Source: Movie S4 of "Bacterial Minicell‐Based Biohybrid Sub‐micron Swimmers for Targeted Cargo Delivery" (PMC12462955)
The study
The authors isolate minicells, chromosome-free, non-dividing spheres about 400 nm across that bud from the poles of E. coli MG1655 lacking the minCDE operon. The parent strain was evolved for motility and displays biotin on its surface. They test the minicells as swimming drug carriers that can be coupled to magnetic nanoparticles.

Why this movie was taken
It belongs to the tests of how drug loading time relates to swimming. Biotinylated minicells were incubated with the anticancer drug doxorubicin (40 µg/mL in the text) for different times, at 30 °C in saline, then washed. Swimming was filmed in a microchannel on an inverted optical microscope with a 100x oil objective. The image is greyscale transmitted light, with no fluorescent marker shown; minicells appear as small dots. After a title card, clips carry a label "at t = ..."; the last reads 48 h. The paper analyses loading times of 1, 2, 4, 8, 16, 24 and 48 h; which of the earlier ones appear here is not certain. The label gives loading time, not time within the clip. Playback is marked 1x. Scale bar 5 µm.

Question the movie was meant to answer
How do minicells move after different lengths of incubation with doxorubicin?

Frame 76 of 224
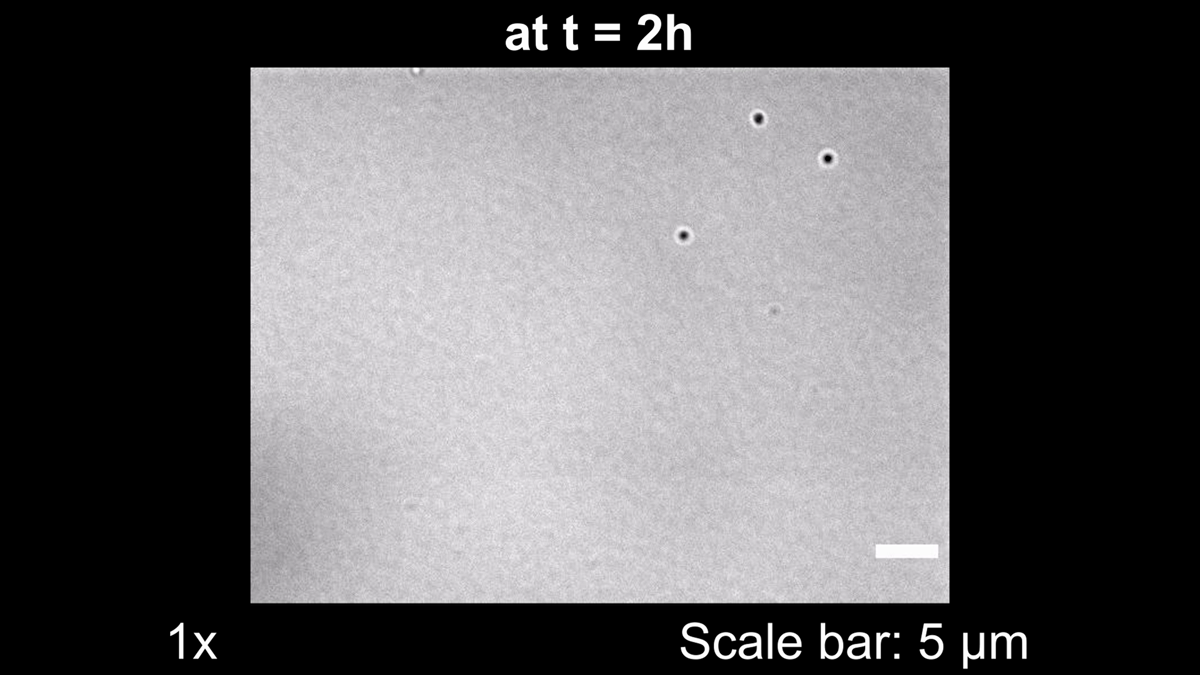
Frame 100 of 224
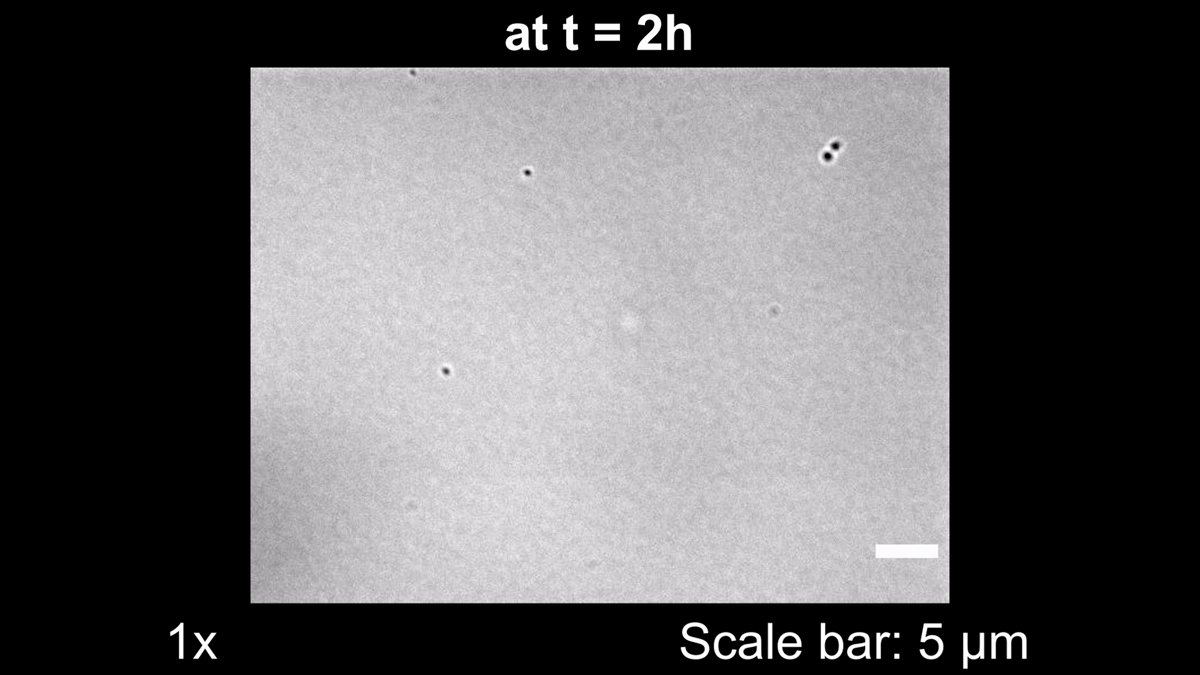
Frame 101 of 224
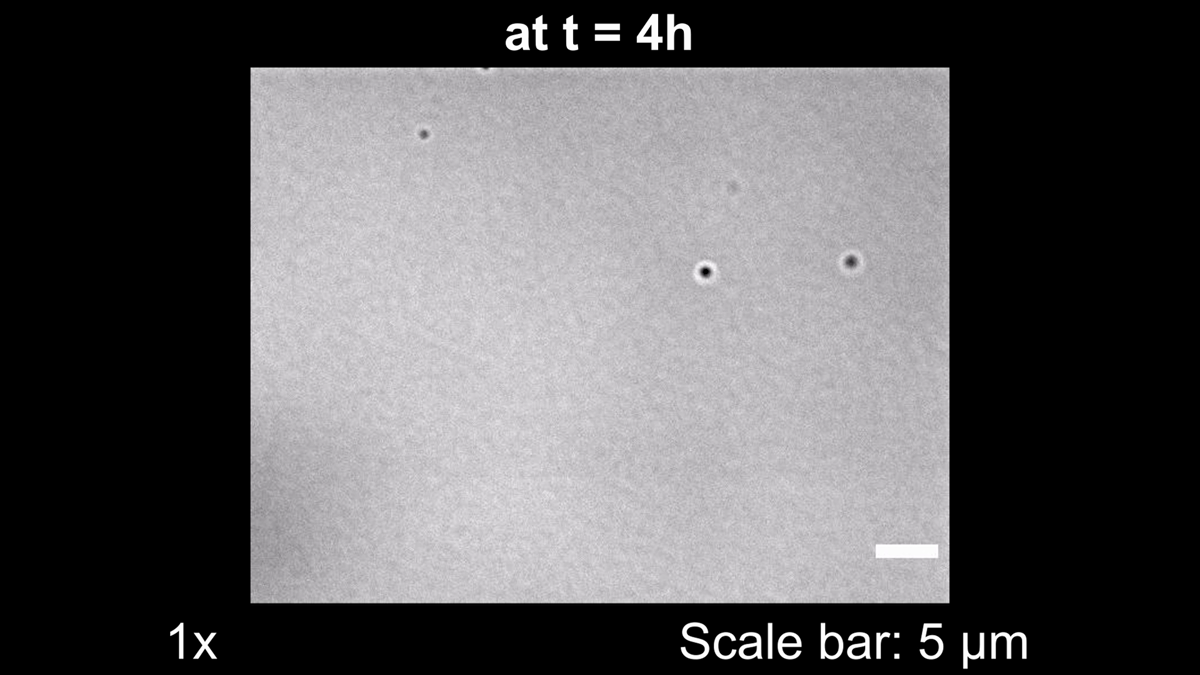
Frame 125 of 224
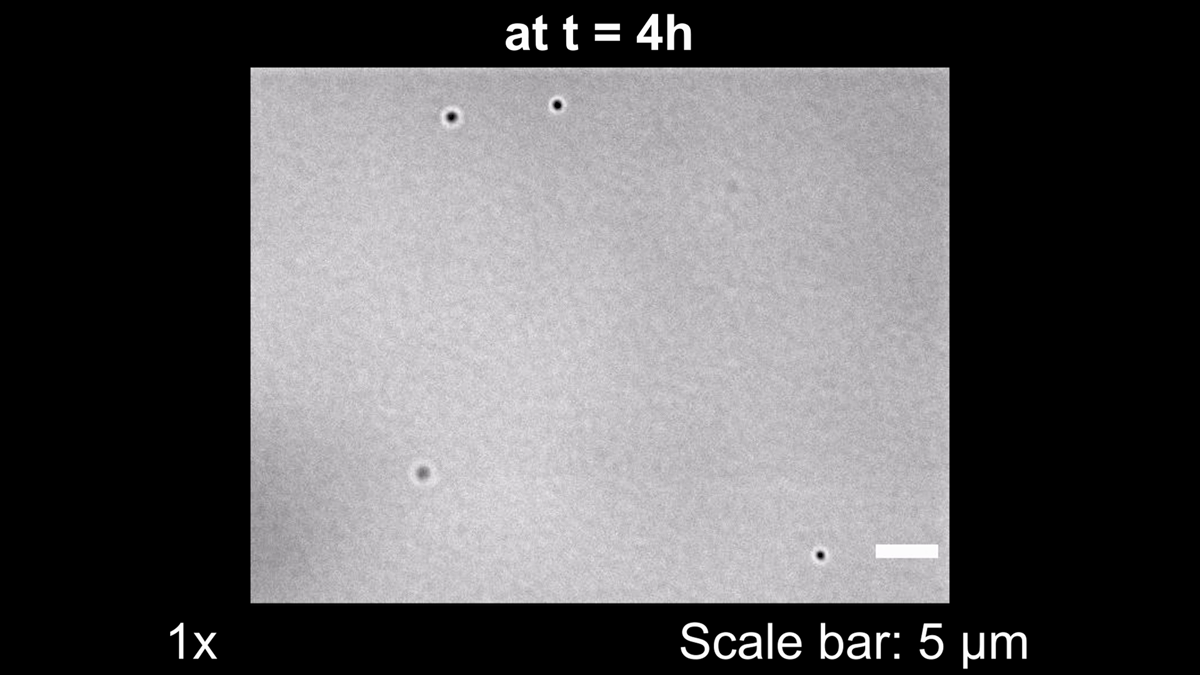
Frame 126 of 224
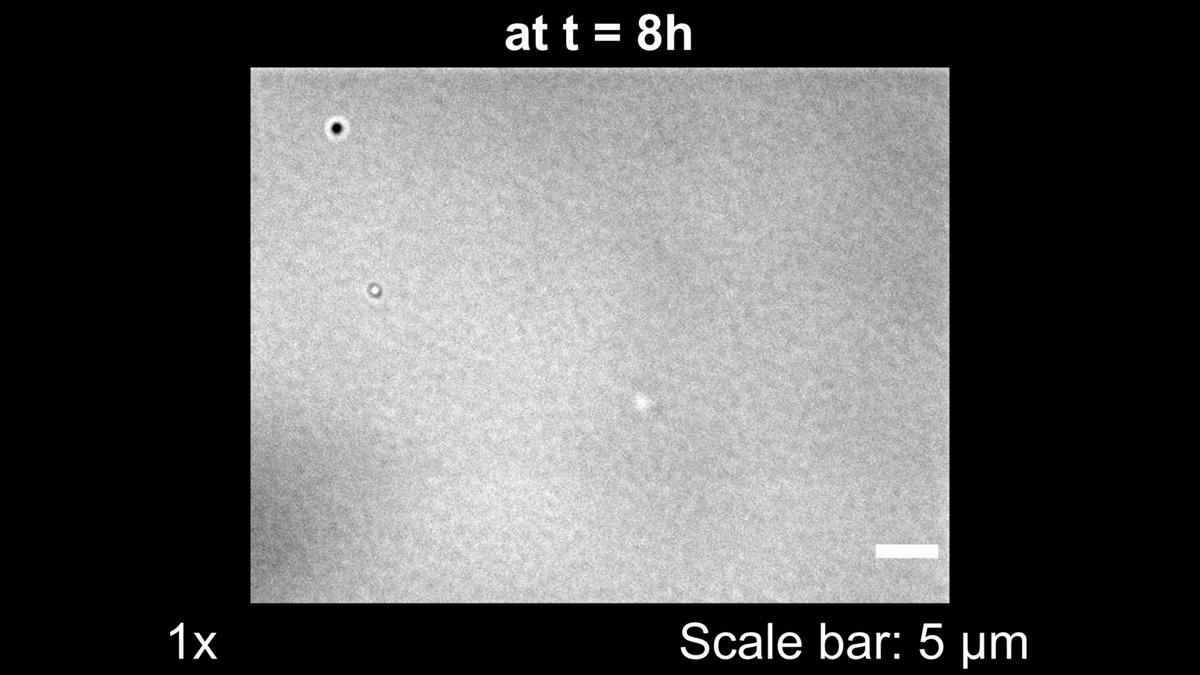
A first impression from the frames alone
A minicell shuttles along nearly one line, returning in depth as well as position. Seen: the minicell runs right, comes back left, then runs right again along almost the same track (about 6, 8 and 12 µm in the notes). It is dark near the left end (101-102), a faint ring at the far end (109) and dark again on return (115), so its depth seems to be retraced too. Established: at low Reynolds number, reversing a rigid propeller retraces the path, and a many-flagellated E. coli normally tumbles instead. Inference: a minicell with one or few flagella may swim run-reverse, making motor switching visible as reversal. This differs from simple forward swimming and matters for how such carriers explore space.

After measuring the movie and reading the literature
A drug-loaded minicell swims back and forth
In the 4 h clip one chromosome-free minicell (1 of 32 moving tracks in this movie) turned round by nearly 180 degrees four times in about two seconds and closely retraced its last long path; the movie cannot show whether its motor switched direction or it tumbled and happened to come back.

A minicell pinched from the pole of a many-flagella bacterium may inherit only one or a few propellers. Whether it tumbles or simply backs up bears on how such carriers search space. This movie cannot settle it: filaments and motors are unseen, there is no non-switching control, and my chance test for retracing did not come out in favour.

What is seen: in the 4 h clip, 1 of 32 mobile tracks in the movie moves back and forth repeatedly. With the two repeated frames removed, it makes five legs of 2.8, 2.3, 7.0, 8.8 and 12.4 µm separated by four turns of 166-177 degrees. The first reader saw three legs. The legs are straight and too long for diffusion, and neighbours do not share the motion. A second minicell passes close at frames 120-121, so the last few frames carry a small risk of exchanged identity.

The retracing is only partly right. The last two legs overlie each other to 0.15 µm (median) over 8.5 µm, but the earlier pair separates by up to 1.9 µm. Depth is not retraced: at the same position the minicell was faint on the way out and black on the way back.

One further minicell, at 1 h, ran 14.0 µm, turned 179 degrees and came 8.4 µm back within 0.07-0.87 µm of its old path. Movies S1, S2 and S5 gave no clean case; the hits inspected failed, and S1 is too dense to judge.

How unusual is it? A persistent walk built from the other tracks retraces by chance in 3% of tracks, about one in 32; two were seen, so no clear excess. Three detected reversals in one track is rarer, 0.2% per track or about 7% over the movie, and the track was picked by eye.

The paper gives minicells 1-3 flagella, and the faster rightward legs would suit alternating push and pull, though the 1 h minicell shows little speed difference. I put motor-switch reversal at about 50%, by inference. The main rival, at about 35%, is ordinary tumbling: near-spherical E. coli turn by all angles (PMC5435708). Flipping of the bundle without switching is also known (PMC7326100).

The source paper plots mean speeds only for this experiment (Fig 4g, S9); Fig S8a shows some hooked tracks without turn analysis. The nearest paper treats motile minicells as running and tumbling (PMC12203475); forward-backward E. coli are known in another strain (PMC7522084). What is left as new is one tracked example, plus one single reversal. Nothing ties it to doxorubicin.

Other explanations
1. Ordinary run-and-tumble with turns that chanced to be near 180 degrees: about 35%. For: near-spherical E. coli have uniformly distributed tumble angles (PMC5435708); retracing is not in clear excess (2 of 32, about 1 expected). Against: four of four turns >=166 degrees is about 4e-5 for uniform planar turns, before selection, and two legs are short.
2. Bundle flips to the other side without a motor switch: about 8%. For: shown in E. coli, also in cells grown in bulk (PMC7326100). Against: described after jamming; no obstacle seen.
3. Identity swap or overlapping minicells: about 5%. For: close pass at 120-121, and the contrast jump at 110-112. Against: no second object seen near the turns at 105, 109 or 117.
4. Flow or stage motion: about 1%; neighbours do not share it.
5. Brownian motion: about 1%; legs too long and straight.
Doxorubicin as the cause cannot be tested: no reversal flagged in 11 mobile tracks at 0 h, but numbers are tiny and there is no drug-free timed movie.

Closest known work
Nearest: PMC12203475 (opened by passages). Motile E. coli minicells tracked at 50 frames/s, with runs, tumbles and run durations. Same kind of object; no reversal or turn angle in the passages read.
PMC7522084 (opened by passages): E. coli ATCC10798 swims forward and backward, mean turn 150 degrees, seen in cells with few filaments. Same pattern, but whole cells of a strain whose filaments stay curly.
PMC5435708 (opened by passages): turn angle against cell shape; near-spherical cells uniform, long cells run-and-stop/reverse. This argues against body shape as the reason.
PMC7326100 (opened by passages): reversal without motor switching in whole cells.
PMC3917375 (opened by passages): flagellar number and tumbling in whole cells.
PMC4817248 (abstract only): singly flagellated P. aeruginosa.
Left as new: only a tracked example of repeated, partly retraced reversal in one minicell (plus one single reversal).

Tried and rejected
Depth retracing from contrast: rejected. Shared flow: rejected. Excess of retracing over a persistent walk: not found (2 of 32, about 1 expected). Shuffling the target's own step directions gives >=3 reversals in 7% and >=2 in 31%, so reversals alone are not striking against that null; >=2 reversals together with its elongation occurs in 0.4%. Persistent-walk null: >=1 reversal in 31% of tracks, >=2 in 4%, >=3 in 0.2%. Automatic counts in S1, S2, S5 rejected as evidence: swaps in dense fields, parent rods before isolation, or detections along the image border. The 24 h hit (frame 186) rejected: position jumps about 30 px in one frame and the return leaves the old track. Frame rate is not stated in the passages read; about 12 frames/s is inferred from the repeat pattern and published speeds.

